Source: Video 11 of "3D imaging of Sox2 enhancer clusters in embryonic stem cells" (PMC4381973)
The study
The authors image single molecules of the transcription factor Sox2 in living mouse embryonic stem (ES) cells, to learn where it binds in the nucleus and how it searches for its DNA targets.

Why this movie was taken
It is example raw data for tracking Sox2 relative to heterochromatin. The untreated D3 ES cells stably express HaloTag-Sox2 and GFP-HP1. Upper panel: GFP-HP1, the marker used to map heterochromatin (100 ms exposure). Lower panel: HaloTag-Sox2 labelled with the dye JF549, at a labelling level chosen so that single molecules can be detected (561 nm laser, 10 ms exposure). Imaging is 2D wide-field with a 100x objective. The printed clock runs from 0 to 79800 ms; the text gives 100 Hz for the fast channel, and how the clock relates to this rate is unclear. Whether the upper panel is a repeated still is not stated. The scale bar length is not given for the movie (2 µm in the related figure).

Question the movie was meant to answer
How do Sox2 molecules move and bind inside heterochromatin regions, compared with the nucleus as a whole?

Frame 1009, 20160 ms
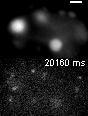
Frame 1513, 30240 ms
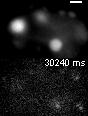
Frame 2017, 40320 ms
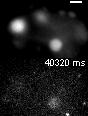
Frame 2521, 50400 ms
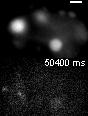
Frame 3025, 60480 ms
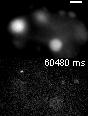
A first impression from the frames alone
One spot beside the largest chromocenter appears to be reoccupied by Sox2 across about 40 s. Seen: Sox2 signal appears at nearly the same place at 22820 ms, at 50120 ms (grainy), and then through the longest stay of the movie, 56980-61740 ms. By eye the positions agree within a few percent of the nuclear width. Another site a short distance away is used at 45500-48580 ms. The notes report stays in this strip but not reuse of one position. Inference: this could be a favoured binding site or a small cluster of sites next to pericentromeric chromatin. Against this, I found the match after looking. The strip may also simply be in better focus, and drift cannot be followed in the HP1 panel because it is a repeated still.

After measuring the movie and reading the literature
Repeated Sox2 visits to one spot look accidental
In one cell, one Sox2 molecule sits for nearly 5 clock-seconds beside the left chromocentre, but both claimed earlier visits are blurred one-frame flashes and coincidences like these are no more frequent than expected by chance.

What could not be tested comes first. No DNA-binding mutant or raw H2B tracks are available, only every 7th frame could be read, and the HP1 panel is a still, so drift is known only roughly. The evidence is one site in one cell.

The question is whether Sox2 returns to one position beside the left chromocentre, as a favoured binding site would require. Of the three claimed occupancies, one is a stay. From 56.98 to 61.74 clock-seconds a sharp spot holds its place in the HP1-poor strip, the longest stay tracked here. If the stated 100 Hz is right, the clock may run at twice real time. The signals at 22.82 and 50.12 s each last one kept frame and are blurred; the first was elsewhere a frame before. They may be diffusing, defocused or very briefly bound; that is untested.

The reader missed two brief, sharp visits, at 23.7 and 32.1 s. These are the best evidence for reuse: two visits of at least two detections against 0.46 expected nearby, p=0.055. Either drift model cuts them to one. No other stay of three or more detections falls within 1.5 pixels. Flashes like the two claimed are ordinary: 26 of 27 long-stay sites have at least two within 2 pixels.

Across the movie, stays 20-50 s apart share a position 7 times against 8.6 by chance. There is an excess at shorter gaps (9 vs 2.5 below 5 s; 13 vs 7.0 at 5-20 s), which blinking or broken tracks may cause, though I have not shown it. The same procedure does find recurrence in Video 7, in 2 of 2 cells, even beyond 50 s, without excluding repeat detection of one molecule. Power here is limited: 15 added revisit pairs are found 82% of the time, 5 only 16%. Reuse is therefore unsupported rather than excluded.

A milder reading is an ordinary binding cluster: five stays lie within 4.8 pixels, two overlapping in time. With the smoothest null, stays do cluster, but less or not at all with tighter ones, and this site's neighbour count is just the median.

The source paper already plots tracks for this cell, Sox2 clustering and repeated arrivals within clusters, with clusters segregated from heterochromatin. Nothing supported is left as new.

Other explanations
1. Ordinary Sox2 binding cluster with several sites within about 0.6 um (about 12%). FOR: five stays of >=3 detections (likely five molecules) within 4.8 px, two overlapping in time; with the smoothest null, stay pairs are in excess at 0-4.5 px (p=0.036, 0.005, 0.002), repeated at 1.5-6 px on an independent linking. AGAINST: excess largely vanishes with tighter nulls (p=0.032 remains at 3-4.5 px, bandwidth 5); this site's neighbour count equals the median of all stays, 2, maximum 7.
2. One exact site reused across about 40 s (about 3%). FOR: the p=0.055 above. AGAINST: it falls to 1 visit under either drift model, no repeated stay. The 1.2 px wander in 4 s means chromatin motion over 34 s may hide or fake identity.
3. Uneven detectability or focus: density-weighted nulls reproduce most pair counts, so it can account for the finding, but true clustering is not separable from it here.
4. Blinking or broken tracks: may explain short-gap excess, not a 34 s interval.
5. Repeated or spliced frames: no duplicate consecutive kept frames.

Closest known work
PMC4381973 (source; opened in passages, checks, plus figures): nearest. Same protein, cell type and HP1 marker; plots recurrent arrivals within Sox2 clusters lying outside heterochromatin. Differs: cluster scale and thousands of 3D events. Left as new after it: nothing supported. PMC11042322 (opened in passages): Zelda hubs in fly embryos, occupancy through binding frequency and molecules revisiting regions; differs in factor, organism and scale, with revisits inferred from trajectory angles. Other search results were seen as titles and openings only, none closer.

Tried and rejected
Drift rescue: haze drift (1.0-2.4 px) tried as two linear models; it reduced, not raised, the brief-visit count at 1.5 px. Pixel-wise visit counts (site 8, nuclear median 8), pair correlation at bandwidths 3, 4, 5, 8, gap-resolved recurrence, injected revisits, local probes. The pair excess with the smoothest null was not taken as proof of clustering because it depends on bandwidth. Video 7 excess was not taken as proof of new molecules: it is highest at gaps of 0.5-5 s (22-30x), as re-detection would give, and Video 7 positions are not drift-corrected because green registration returned exactly zero.

